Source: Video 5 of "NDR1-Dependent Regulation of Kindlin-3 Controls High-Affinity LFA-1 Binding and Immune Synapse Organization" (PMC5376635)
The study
The authors place antigen-specific mouse T cells on supported lipid bilayers carrying the adhesion ligand ICAM-1 and peptide-MHC (pMHC), which stand in for an antigen-presenting cell. They image the contact, the immunological synapse, and test what Rap1 signalling does in adhesion through the integrin LFA-1 and in synapse organisation.

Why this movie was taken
It is part of the description of where active Rap1 lies in the synapse, in a naive OT-II T cell with no gene knockout or knockdown stated. Green is a GFP-tagged RalGDS-RBD probe that binds GTP-bound (active) Rap1 and Rap2; blue is fluorescently labelled pMHC on the bilayer, whose bright spots mark microclusters. ICAM-1 is not displayed. Single merged panel, apparently TIRF, so signal comes from close to the contact plane. One frame every 5 s; the printed clock runs from 00:00 to 15:00 (min:s). Field 10 × 10 µm (200 × 200 pixels, about 0.05 µm per pixel).

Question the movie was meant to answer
How are active Rap1 and pMHC microclusters distributed across the contact, relative to each other, and does either pattern change over time?

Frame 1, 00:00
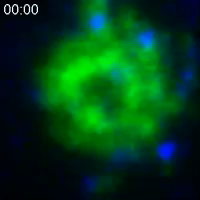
A naive OT-II T cell is reading a bilayer that stands in for an antigen-presenting cell. Its receptors bind pMHC and gather it into microclusters, while LFA-1 grips ICAM-1. In T cells generally, receptor signalling loads Rap1 with GTP, and active Rap1 acts through effectors such as RIAM and RAPL to promote LFA-1 adhesion. Actin flow and dynein carry microclusters inward, classically building a central cluster (cSMAC) inside an LFA-1-rich ring (pSMAC). The experiment asks where active Rap1 sits as this sorting proceeds; the RBD probe also reads Rap2.

The contact is already polarised in its Rap signal but has not gathered its antigen. The probe forms an uneven ring around a dim centre roughly 2 µm across, with weaker signal spreading outward over a footprint of about 6–7 µm. The brightest pMHC clusters lie at or beyond the edge of that footprint, with only a faint one on the ring's inner border and no central cluster. The ring therefore precedes pMHC centralisation here, and clock zero is probably not first touch. It may mark a forming pSMAC, but ICAM-1 is not shown, and a centre lifted off the bilayer would also look dim in TIRF.

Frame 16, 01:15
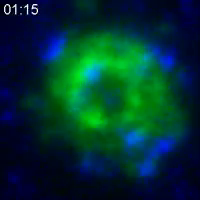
The T cell renews its pMHC contacts around an active-Rap ring that holds its form, without steady inward delivery. Two marginal contacts look tethered: one at the lower right drifts only about 0.6 µm in the first minute, and one at the upper right is held near one site from about 00:20. Others come and go.

A bright cluster sits on the ring's lower inner border from 00:50 to 01:00. It probably did not come from the marginal pair seen at 00:40: that would mean over 1 µm in 5 s, and pMHC is still at the margin when it appears. A weak spot lies inside the centre at 01:05, and a cluster occupies the opposite inner border at 01:10 and 01:15. One cluster crossing would need steps of about 0.9 and 1.3 µm in 5 s, several times the roughly 40 nm/s measured for microclusters in primary T cells (PMC12936205), so separate, short-lived clusters are likelier.

Nothing piles up in the centre, which holds only faint pMHC, partly matched by background.

The ring's strongest arcs stay roughly in place while clusters come and go, so active Rap is not simply concentrated at each microcluster. Local activation or retention on the membrane or cortex probably maintains it, though the probe cannot distinguish these.

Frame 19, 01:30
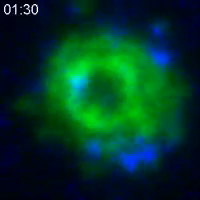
The T cell keeps its active-Rap ring around an antigen-poor centre, with no net inward delivery of pMHC over these 15 s. The probe now outlines the centre more evenly, with the arc facing the upper-right margin filling in, though a change this small could be fluctuation. The lower-left arc stays strong without a bright microcluster on it, further evidence that Rap signal does not simply mirror local pMHC density.

pMHC persists on the ring's opposite inner border, displaced sideways by about 0.9 µm. It weakened at 01:25 before brightening, so one cluster sliding along the border and replacement by another are both possible. Upper-right pMHC stays near the margin, while the upper-left marginal cluster is gone by 01:25. Lower clusters change brightness and position without progressing inward, probably by merging, splitting or turnover. These clusters are probably tethered or short-lived, and sustained transport is not shown.

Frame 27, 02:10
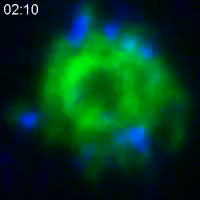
The T cell is still capturing antigen mainly at its margin, with the centre unfilled. Around the upper margin, pMHC clusters form and rearrange, while one at the upper right is held near one place from 01:45. By 02:10 another stretches along a thin outward process, and one appears beside the opposite flank, where faint probe signal already marked an extension. These are probably protrusions probing the bilayer; in other work, T-cell microvilli carry concentrated TCR (PMC8222282).

Inward movement is brief. The lower cluster shifts about 0.5 µm toward the ring between 02:05 and 02:10, one 5 s step and fast for actin flow, while earlier clusters there advanced, split or faded. A bright cluster inside the right margin at 02:05 is almost gone 5 s later. Loss or dispersal thus competes with transport.

The inner-border cluster dims by 01:45 but is not lost: pMHC slides about 0.75 µm along the border between 01:30 and 01:50, near 40 nm/s if it is one cluster, and stays there as a weak patch. It follows the edge of the centre instead of entering it. The active-Rap arc beside it stays strong and broadens by 02:10, so maintaining that arc does not require a bright local microcluster, although earlier TCR signalling could have initiated it. The opposite arc fluctuates, so the ring persists without being static.

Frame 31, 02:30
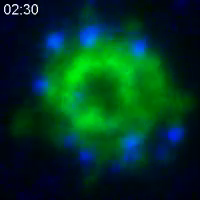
The T cell sharpens its two-zone layout, with active Rap in an inner ring and most antigen clusters strung around the margin. More separate pMHC clusters now dot that margin, several appearing after 02:15, so engagement with antigen is still spreading there. Faint probe signal remains in the flank extension after its bright cluster has left that spot, so the protrusion probably outlasts individual antigen contacts.

Net inward transport is still missing. The upper-right pair becomes one cluster by 02:15, probably by merging, and then stays nearly still for 15 s. The lower cluster keeps the distance from the ring that it reached at 02:10 and slides about 0.7 µm along the margin until 02:25, then lies about 0.3 µm farther out at 02:30. The inward step is therefore not followed by another, as expected if the contact is held in the outer zone. Weak pMHC stays on the ring's inner border.

The Rap ring closes a gap in its upper arc between 02:15 and 02:20 and keeps it closed, with no bright microcluster on that arc. This suggests Rap activation, or retention of active Rap, organised by the contact zone rather than by each cluster.

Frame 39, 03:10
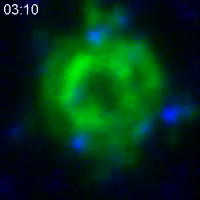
The T cell renews many of its marginal antigen clusters rather than accumulating them, and its flank process now offers the clearest candidate for inward transport. A pMHC cluster appears on that process at 02:55, is not detectable at 03:00, and at 03:05 one lies about 0.9 µm away toward the cell body. That gap makes replacement possible. From 03:05 to 03:10 the cluster moves about 0.3 µm inward, roughly 50 nm/s, compatible with actin retrograde flow or retraction of the process, with a faint tail left outward. The probe-positive process was there first, so the membrane probably reached the bilayer before gathering this antigen. The upper extensions also strengthen, with pMHC at or near their bases.

Proximity to the ring does not secure delivery. The upper-right cluster stays nearly still until 02:55, shifts slightly inward, then is reduced to haze between 03:05 and 03:10, through dispersal, internalisation or lift-off. The centre stays empty, with weak pMHC held on the inner border.

Active Rap still encircles the centre, but its right side becomes patchy while the upper-left arc dominates without a bright cluster. The upper closure seen at 02:30 has weakened, so it was transient.

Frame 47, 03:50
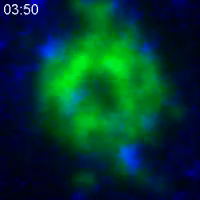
The T cell keeps sampling antigen at its margin, and the flank cluster that looked like inward transport fails to deliver. It edges about 0.25 µm farther inward by 03:15 and is gone by 03:20. The cluster on the nearby contact edge is probably not its arrival, since that would need over 0.7 µm in 5 s and weak pMHC was already close by at 03:10. This edge cluster brightens, stays near one spot for about 20 s, then fades, as expected of a tethered, short-lived contact.

The upper-right contact, reduced to haze at 03:10, is bright again at almost the same place from 03:15 to 03:30. Antigen is thus re-engaged, or re-enters the imaging plane, at a site the cell has held since before 02:00.

At the lower margin, bright pMHC appears beside a probe-positive extension by 03:45 and lies about 0.8 µm farther out at 03:50. Microclusters in primary T cells can travel outward as well as inward, but at roughly 40 nm/s (PMC12936205), so replacement is likelier here. The upper process outlasts the pMHC burst at its base at 03:15, again suggesting membrane protrusions outlive single contacts.

The active-Rap ring refills on its right, and by 03:50 two strong upper arcs flank the still-empty centre. Weak pMHC persists on the inner border; its apparent brightening is uncertain because background rises too.

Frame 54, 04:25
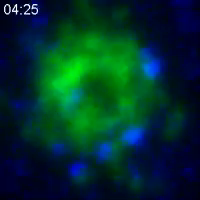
The T cell is engaging antigen in fresh bursts along its lower margin, still without filling the centre. The bright lower cluster steps about 0.5 µm inward by 03:55, then fades to haze by 04:00, so a brief inward move again ends in loss. Bright pMHC flashes just outside the lower margin at 04:05, and from 04:15 further contacts form. One at the lower right brightens, shifts about 0.5 µm by 04:20, then holds nearly still, as if tethered. Another would need about 1 µm in 5 s to be the same cluster at 04:25, so replacement is likelier. Upper-right pMHC jumps between sites and is missing at 04:15, again favouring turnover.

A probe-positive patch below the cell was there from 03:50, but a bright cluster joins it only at 04:25, which supports membrane contact preceding antigen gathering. The upper process fades, probably by retraction or lift-off.

The active-Rap ring persists. Its upper-right arc fluctuates and ends weaker, while the upper-left arc stays dominant. Weak pMHC remains on the inner border, so little antigen is retained there.

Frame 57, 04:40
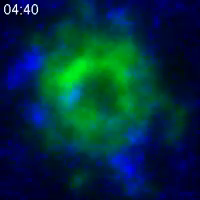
The T cell is moving its antigen engagement around the margin rather than inward. The lower-right and upper-right pMHC clusters weaken or vanish by 04:35, while new ones appear on the left flank. One of these holds nearly still from 04:35 to 04:40, and the other spreads into an elongated patch. Below the cell, a bright cluster at 04:35 lies about 1.5 µm from its predecessor, too far in 5 s for actin-driven transport, so it is probably a new contact. It then breaks into a diffuse streak. The outer lower cluster shifts outward and is gone by 04:35, yet its probe-positive patch remains, so that membrane contact outlasts its antigen.

The inner-border pMHC stays in place while marginal clusters turn over, suggesting a more stable holding site. It looks brighter at 04:40, but no cluster is seen arriving and background has risen. The active-Rap ring persists: its upper-right arc recovers from 04:30, again without a lasting bright cluster on it, and the centre remains unfilled.

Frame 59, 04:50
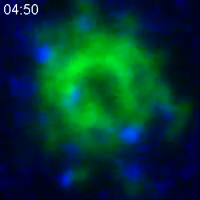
The T cell keeps its active-Rap ring nearly unchanged while antigen contacts keep turning over at the margin. By 04:50 the two upper arcs join over the still-empty centre and probe signal spreads outward on the right toward the flank process. Relative to the ring, the outer zone only returns to about its level at 04:25, so this is recovery from a brief dip more than a widening of the active-Rap zone.

Two marginal pMHC clusters, at the upper left and lower left, appear at 04:45 and are gone 5 s later. In contrast, the lower-right marginal cluster brightens almost in place, so it probably recruits pMHC locally while tethered. The upper-left flank cluster shifts about 0.6 µm, mostly along the margin, and ends at the probe-positive edge. Antigen also appears beside the persistent lower membrane patch, which was there first.

Inner-border pMHC dims at 04:45 and recovers without a visible arrival, while background changes the same way, so its 04:40 brightening was probably fluctuation rather than accumulation.

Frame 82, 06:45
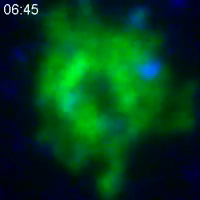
The T cell broadens its contact with the bilayer while active Rap stays ringed around an unfilled centre. Its probe-positive footprint grows from about 42 to 49 µm²: by 06:45 the flank process widens into a sheet joined to the cell body, and the lower patch becomes a connected process. Both outlast nearby pMHC clusters, consistent with membrane spreading. More probe signal at the periphery could mean closer apposition, Rap activation or both.

Marginal antigen still turns over without net inward delivery. The upper-left flank cluster stays within about 0.4 µm of one site until 05:30, as if tethered, then pMHC reappears along that margin until about 06:00 in shifting positions, and all bright clusters there are gone by 06:45. An upper-right cluster reappears at almost its 05:10 site, perhaps a favoured contact. The total absence of pMHC at 05:05, outside the cell too, is an imaging gap.

Inner-border pMHC persists almost in place for the whole two minutes, strengthening the holding-site idea. A faint new patch sits on the lower inner border, with no visible arrival. The upper-left Rap arc stays dominant, but the upper closure seen at 04:50 opens and re-forms, so it was not a lasting change.

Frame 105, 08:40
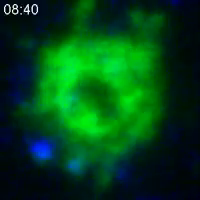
The T cell keeps its active-Rap annulus while withdrawing part of its footprint and moving antigen engagement to its lower margin. Around 08:05 to 08:40, with flicker, the upper-left arc stands out less from the rest of the ring, and the central gap remains at about half the ring's level. The whole contact appears brighter at 08:20 and again at 08:40 but dimmer between, and each frame seems stretched to its own brightest signal, so this gives no evidence for more GTP-loaded Rap or closer apposition.

The right flank sheet fades from about 07:05 and is absent by 08:40, probably retracted or lifted off, and the footprint shrinks from about 49 to 43 µm². The broadening seen at 06:45 was therefore not sustained, although an upper-right protrusion strengthens.

Clusters at the lower and lower-left margin come and go. One at the lower margin stays in place from 08:15 to 08:25, as if tethered; another at the lower left lies about 0.4 µm nearer the cell at 08:40 than at 08:25, yet remains at the edge. Inner-border pMHC brightens at 07:40 and 08:20 but dims after each, and the lower inner patch is lost. The site persists without lasting accumulation.

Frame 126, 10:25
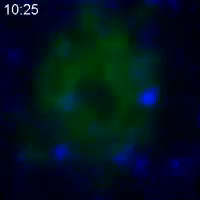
The T cell keeps its broad active-Rap annulus around an antigen-poor centre, with the upper-left arc again standing out by 09:15. At 10:25 probe signal drops to about a quarter of its 10:20 level across the whole contact, while its pattern is unchanged and pMHC clusters stay sharp. A fall this uniform in 5 s is almost certainly an imaging or display change; Rap inactivation or membrane lift-off would hardly spare the pattern.

Marginal antigen turnover continues without inward transport. The lower-right cluster of 09:00 spreads along the edge at 09:05 and lies farther out, as a weaker patch, at 09:10. The bright cluster that appears nearer the ring at 09:15 would need a jump of about 1 µm in 5 s, so it is probably a new contact. At 09:20 pMHC stretches from there along the right margin, and by 09:25 it is gone. Other contacts last longer: one on the left flank holds its place from 09:25 to 09:30 and pMHC stays close by until 09:50.

The right-margin cluster at 10:25 lies almost 2 µm from the nearest bright one of 10:15, too far for actin-driven movement in 10 s. Inner-border pMHC persists, made more obvious by the dim probe, while the centre still holds no bright cluster.

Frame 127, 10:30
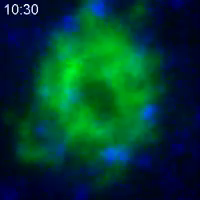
The T cell's active-Rap annulus was evidently intact all along: probe signal returns across the whole contact within 5 s, with the upper-left arc again strongest and the oblique central gap in the same place. Rap inactivating and reloading everywhere at once, or the membrane lifting and re-settling into the same pattern, is very unlikely, so the 10:25 collapse was an imaging dip.

Antigen contacts keep turning over at the margin. The lower-left cluster fades nearly in place beside a probe-positive extension, while two clusters appear along the upper margin, one at the tip of the upward protrusion. The right-margin cluster lies about 0.7 µm farther along the edge, fast for actin-driven transport, so replacement is possible. The lower-right cluster becomes a side-by-side pair, lengthening along the margin rather than inward.

Inner-border pMHC persists within about 0.3 µm, and the centre still gathers no cluster.

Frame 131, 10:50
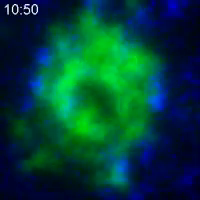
The T cell keeps catching antigen at its margin and losing it before the centre, while its active-Rap annulus holds. A bright pMHC cluster appears at the upper-right margin at 10:35 and lies about 1 µm farther along the edge at 10:40, around 200 nm/s and too fast for actin-driven transport, so replacement is likelier. By 10:45 to 10:50 only haze remains over the outer probe zone, probably through dispersal or loss from the contact plane. The upper-right annulus brightens as this happens, so local receptor signalling could contribute, but one coincidence amid flicker is weak evidence.

The lower process carried probe signal before pMHC appeared near its base at 10:45. Antigen lies about 0.9 µm farther out, on the process itself, by 10:50, which suggests new capture by an existing protrusion rather than inward transport. The left-flank cluster's absence at 10:40 is doubtful, because pMHC signal dims across most of the field then. Inner-border pMHC remains and the centre stays unfilled.

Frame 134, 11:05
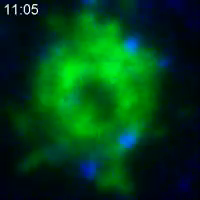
The T cell exchanges nearly all its marginal antigen contacts within 15 s while its active-Rap annulus stays in place. The left-flank pMHC clusters fade and are lost by 11:00, when background pMHC signal is high, so dimming does not explain their absence. The lower process also loses its pMHC by 10:55 yet keeps its probe signal, again outlasting the contact.

At the lower right, a bright cluster at 10:55 lies about 0.5 µm farther out at 11:00, with pMHC haze beside it. The compact cluster at 11:05 lies about 1.4 µm from that spot, too far for one actin-driven step; it more likely gathered from the nearby haze or formed anew. A cluster beside the lower process shifts inward about 0.35 µm in 5 s, compatible with actin flow but only a single step.

Inner-border pMHC brightens at 11:00 without a visible arrival, then dims, so the site still shows no net accumulation. The annulus's right side fills somewhat, but its centre gains no cluster.

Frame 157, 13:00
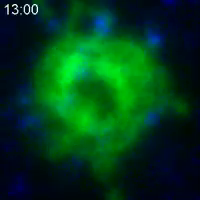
The T cell may now be moving some antigen inward, though only to the annulus's inner edge. Bright clusters sit on the upper margin from 11:35 to 11:50. At 12:05 and 12:10 a cluster lies in the gap between the two upper Rap arcs; pMHC there is then weak, and from 12:25 a patch occupies the upper inner border, still visible at 13:00. If linked, the last stretch is about 1 µm in 15 s, near 70 nm/s and somewhat fast for actin flow. Without a bright cluster bridging 12:15 and 12:20, local gathering of a new patch is as likely.

The older site on the left inner border persists and lengthens to about 0.7 µm along the border at 11:55 and 12:05. At 12:35 pMHC dims across the whole field, so its weakness there means little.

Elsewhere, marginal turnover continues. At the right edge, pMHC is bright at 11:25, missing at 11:45 and bright nearby at 11:55 and 12:00, suggesting a recurrently engaged site rather than one lasting cluster.

Broad upper, upper-right and lower-left protrusions withdraw or lift off in turn, and a right-flank process forms, leaving a rounder contact. The active-Rap annulus keeps its paired upper arcs, now often close to equal strength, around a still-unfilled centre.

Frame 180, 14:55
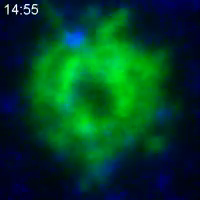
The T cell nears the end of the movie without building a central antigen cluster, while its active-Rap annulus and paired upper arcs, now about equal in strength, endure. The upper inner-border pMHC patch fades through 13:20 and is lost by 13:40, so the possible delivery around 12:25 gave no lasting accumulation. The older inner-border site on the left remains; its brightening at 14:15 coincides with high pMHC background and is weak evidence of recruitment.

Some marginal contacts now hold for a minute or more. A right-flank cluster is present from 13:25 to 14:50, missing only at 14:15, and moves under 1 µm, mostly along the edge. One on the left flank recurs near the same place from 13:05 to 14:00. Neither travels toward the centre, as expected of tethered or repeatedly engaged sites. A second right-flank cluster lies farther out at 14:00 and is then lost.

Two upper-margin clusters at 14:35 give way to one elongated cluster between their positions at 14:55, possibly by merging, still outside the brightest arcs. pMHC also sits at the tip of a strengthening upper process at 14:45 and 14:50 and is gone at 14:55, although the process remains.

The active-Rap pattern outlasts these contacts, probably through contact-wide organisation, perhaps by LFA-1 and actin, neither seen here.

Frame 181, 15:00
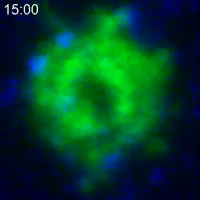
The T cell ends the movie still renewing its antigen contacts at the margin, with active Rap ringing an unfilled centre. A bright pMHC cluster appears at the upper-left edge, about 2 µm from the elongated one of 14:55 and so almost certainly a new contact. The elongated cluster becomes a compact spot about 0.6 µm farther along the margin, which could be sliding or loss of one end, but not inward delivery. pMHC is back at the tip of the upper process that carried it until 14:50 and kept its probe signal in between, so an existing protrusion probably re-engages antigen. The right-flank cluster fades.

The inner-border site brightens slightly, within its usual flicker, while the paired Rap arcs persist with modest reshaping. In this cell, active Rap (Rap1, Rap2 or both) and bright pMHC thus remain largely segregated for 15 minutes, without the central cluster of a classical bull's-eye synapse. Contact-wide organisation remains the likeliest basis for the Rap ring. A link to LFA-1 adhesion is a guess, since ICAM-1 is not displayed here.

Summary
The T cell reads pMHC on the bilayer through its receptors. In T cells generally, that signalling loads Rap1 with GTP to support LFA-1 adhesion, while actin flow and then dynein carry microclusters inward (PMC4923147). At 00:00 active Rap already forms a ring around a dim centre about 2 µm across, with the brightest pMHC at the margin. Over 15 minutes most marginal clusters are replaced within seconds, but a few sites hold antigen for one to two minutes (upper right, 01:45–03:40; right flank, 13:25–14:50). Marginal clusters followed for at least 10 s show no net movement toward the centre (mean change about 0.02 µm, 75 tracks), and none builds a central cluster. A patch on the upper inner border (12:25–13:20), possibly delivered from the margin, is lost by 13:40. The ring persists to 15:00; its upper-left arc dominates until about 10:00, after which the upper-right arc becomes about equal. Overall brightness cannot be compared between frames, because each appears stretched to its own maximum; the dimming at 10:25 and the absence of pMHC at 05:05 are imaging effects. The footprint grows to about 49 µm² near 06:45 and then partly withdraws. The ring outlasts individual antigen contacts, probably through contact-wide organisation, perhaps involving LFA-1 and actin, neither shown here.

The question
Active Rap forms an annulus around a probe-poor centre, while bright pMHC lies mostly at or beyond its outer margin. About 70% of bright clusters sit in the weakly probe-positive outer contact (about 31% of the field), a quarter beyond it, and only about 6% on the bright ring (10% of the field); weaker pMHC overlaps the inner border. The ring is stable in layout with slowly shifting arcs, whereas marginal pMHC turns over without lasting centralisation. On bilayers a cSMAC took about 10 min to form and may need strong stimulation (PMC4923147), so weak stimulation could explain its absence. The movie answers clearly for one cell but only partly for Rap1: the probe also reads Rap2, signal depends on membrane apposition, and initial contact was probably missed. In the paper's companion movie of this same cell, sparse ICAM-1 molecules are scattered over annulus, outer contact and bilayer, somewhat fewer in the centre, without a clear ring. That neither assigns the annulus to a pSMAC nor excludes it.

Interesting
First, a weak pMHC patch stays near the left inner border of the ring from about 01:45 to 15:00, drifting only about 0.6 µm. A cluster sliding along the border from 01:30 probably seeded it or joined a fainter earlier patch. It could be a site where antigen is held or internalised. Persistence is well supported; identity and function are not. Photobleaching pMHC there, with TCR and endocytic markers, would test exchange and uptake.

Second, several probe-positive processes precede or outlast pMHC clusters on them (flank, 02:10–02:55; lower patch, 03:50–04:35), and one appears to re-engage antigen at its tip (14:45–15:00). Membrane may explore first and gather antigen afterwards. Confidence is moderate, because weak pMHC could be missed. A membrane marker with faster two-channel TIRF, with and without agonist pMHC, would test this.

Third, the probe-poor centre stays at about half the ring's level without filling with antigen. It could lack active Rap or lie away from the bilayer; I cannot choose. Interference reflection, a membrane dye and a non-binding RBD control would separate these, and a centrosome marker would test for organelle docking.

